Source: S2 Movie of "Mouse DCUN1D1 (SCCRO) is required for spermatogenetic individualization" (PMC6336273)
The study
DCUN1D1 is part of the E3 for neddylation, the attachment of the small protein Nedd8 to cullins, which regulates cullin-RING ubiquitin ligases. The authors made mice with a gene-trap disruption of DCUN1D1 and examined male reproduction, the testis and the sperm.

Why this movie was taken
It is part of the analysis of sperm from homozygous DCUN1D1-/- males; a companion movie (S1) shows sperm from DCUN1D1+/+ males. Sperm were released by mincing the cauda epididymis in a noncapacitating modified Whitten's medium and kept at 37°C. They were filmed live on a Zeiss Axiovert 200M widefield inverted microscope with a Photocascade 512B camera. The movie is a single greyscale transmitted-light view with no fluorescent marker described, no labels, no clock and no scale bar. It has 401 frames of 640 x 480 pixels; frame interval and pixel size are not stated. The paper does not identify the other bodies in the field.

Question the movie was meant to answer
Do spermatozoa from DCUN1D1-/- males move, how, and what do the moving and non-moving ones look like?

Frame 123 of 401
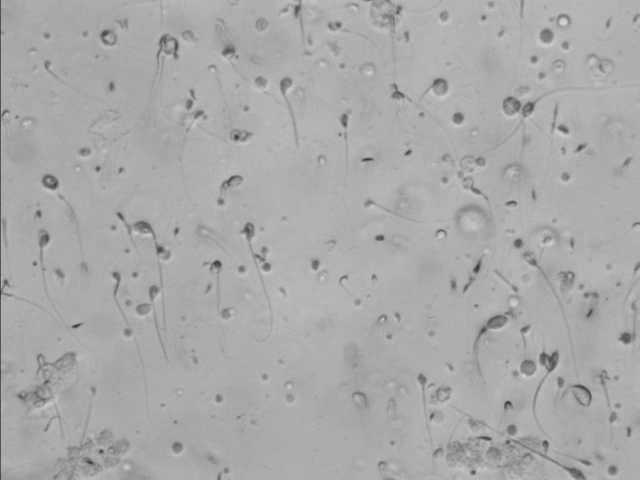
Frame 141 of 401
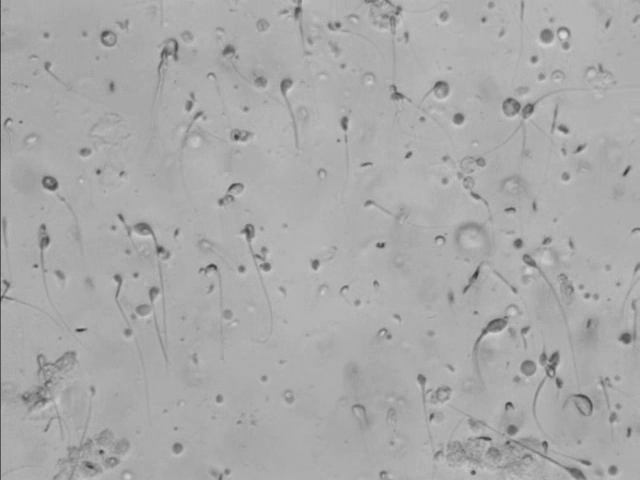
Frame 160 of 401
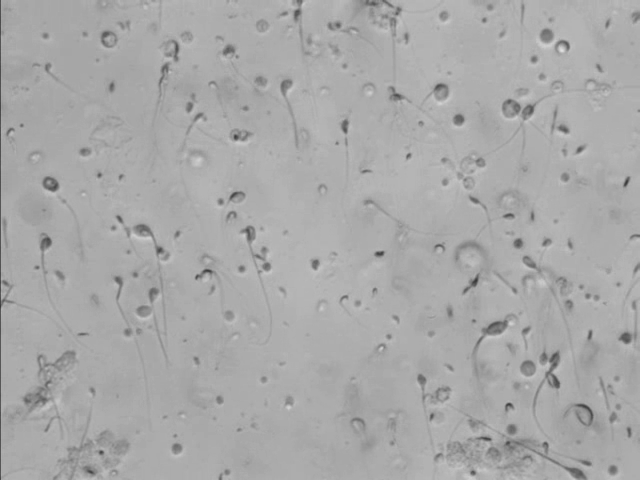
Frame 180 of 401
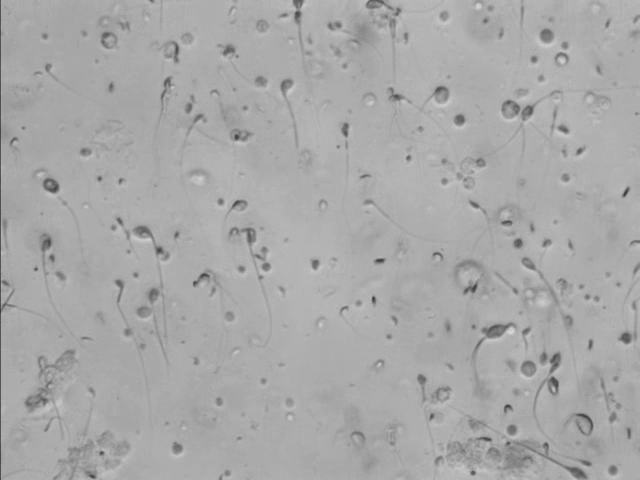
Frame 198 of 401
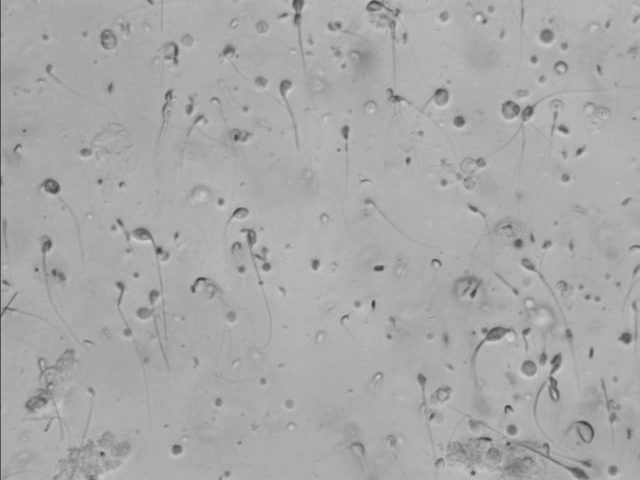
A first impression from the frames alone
One sperm twitches for a limited period, then quiets, and its tail ends curved the opposite way. Seen: between about frames 120 and 320 the head jerks to and fro between consecutive frames. It creeps sideways across the drift, and the tail goes from straight to arched, to nearly straight, then to an opposite curve (about 314-393). Jitter is weak by the end. Inference: the axoneme may be intermittently active but unable to pass a bend along the tail, so bend initiation and propagation may be separable defects. A cell swinging about a snagged tail in the current could do much of this. The unknown frame interval may also alias a real beat.

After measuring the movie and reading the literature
One mutant sperm jerks, and may roll over
In a field of almost motionless mutant sperm, one cell jerks through the whole film while its tail appears to reverse its curve twice, which may be only the bent cell slowly turning over.

What cannot be shown comes first. There is no depth information, frame interval or viability dye, so neither a roll nor a failure to pass bends along the tail can be proved from this film. Everything concerns one cell in one movie.

What is seen is a striking contrast. Nearly all the mutant sperm are inert or sway with the drift. One small-headed cell jerks several times more than the roughly 95 other slow bodies tracked in each quarter of the film. Wild-type sperm light up hundreds of places under a contrast-scaled measure of the same kind; the mutant field has one or two. The cell's jerks do not follow its neighbours, apart from a round body lying on its tail for part of the film. An active cell is much the likeliest cause, though current and tether are not wholly excluded.

The first reader's timing is wrong. The cell jerks in the first frames and in the last; activity only swells in between. The tail's apparent curve reverses twice, near frames 113 and 329, so it ends bent the same way it began. About five other held tails judged by eye do not reverse.

A slow roll would explain this simply: a roughly fixed bend seen from one side, then edge-on, then from the other side. The head is lopsided, and by eye its pale bulge lies on the inner side of the curve in all three bent phases, with the tail lying across it when straight. The measurements only partly agree. Over the whole film the match is weak and often no better than shifted data; it becomes clear only when frames with an overlapping body are left out, a choice made after looking. The first change of bulge side comes some 20-30 frames early, and within the middle phase the two run opposite. I therefore hold the roll at a little better than even. Slow bending in the plane, or turning by current and tether, remain open.

The idea that bends start but cannot pass along is not supported. The near-simultaneous straightening fits several readings, and the fast movement has no clear period and is probably undersampled.

The paper already states that only abnormal, multiflagellated mutant sperm show limited motility. A doubled tail line in some frames would fit but is unsettled. Rolling and loose tethering of mouse sperm are known (PMC4354980), although head-tethered cells there could not roll. Left as new is one cell's double reversal, a small detail that fast filming at several depths with a dye could settle.

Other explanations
1. Active slow in-plane bending, including the reader's bend that starts but does not pass along, about 0.2. For: chord angles at 14, 24 and 38 px coincide at both reversals (about 90 deg at 101; 28-33 deg at 326), and the roll test is not clean. Against: a roll predicts the same coincidence, and the bulge is seen on opposite sides. Whether waves pass along at beat speed is untestable here.
2. Current, contact or tether turning the cell, about 0.2 for the slow reversals, about 0.15 for the jerks. For: bodies pass over it at about 140-240 and the tail passes an anchored body. Against for jerks: about 95 slow bodies in the same flow jitter 3-5 times less. Flow can also drive a roll, so this overlaps with the main reading.
3. Aliased regular beat. The jerks show no clear period, lag-1 autocorrelation 0.04-0.35, and S1 tails change shape wholly between frames, so the fast part is probably undersampled. As cause of the slow cycle it is unlikely, under 0.05.
4. Two flagella. The tail line is doubled within frames 1-20 and about 235-250; blur or a passing tail could do this. Undecided, and it would complicate every bend measure.

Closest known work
Nearest: PMC6336273 (opened), the source: weak motility only in abnormal multiflagellated sperm. Same: this movie. Left over: one cell's time course and its two apparent reversals.
PMC4354980 (opened, passages): mouse sperm roll between left- and right-cheek views, sometimes sparsely, and tether loosely. Differs: normal-headed cells at high frame rate; cells tethered at the head base could not roll, which would count against a roll here if this cell is head-held.
PMC10061002 (opened, passages): in ascidian sperm, calaxin inhibition spares the initial bend but blocks the reverse bend, so separable bend steps are known in principle. Demembranated cells of another species.
PMC7401026 (opened, passages): Ssmem1 knockout, round-headed mouse sperm, 4.1% motile; no comparable single-cell sequence in the passages read.
PMC7136151 (opened, passages): KIF9 mutants, asymmetric waveform; not similar.
PMC6023239 (abstract only): holography of rolling mouse sperm.

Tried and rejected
First tracker returned nothing, rerun; seeds headC and bead followed one bead, then jumped to a passing hooked cell. No dominant period. Lagged tail-angle correlations gave no consistent base-to-tip order: mostly 0.0-0.1 in frames 20-130, apart from 0.37 at one lag; highest at zero lag (0.40-0.48) in 320-400; none in 220-300; shared head jitter and poor ridges limit this. First bulge measure failed over all frames, r = 0.24. The disc measure looked better only with frames 151-205 left out, and the fuller rerun led me to lower the roll from 0.75 to 0.55. A double tail was not settled. Searches for multiflagellated or vibrating mutants gave no closer case. Not runnable here: depth imaging, known frame rate, viability dye, ATP reactivation.

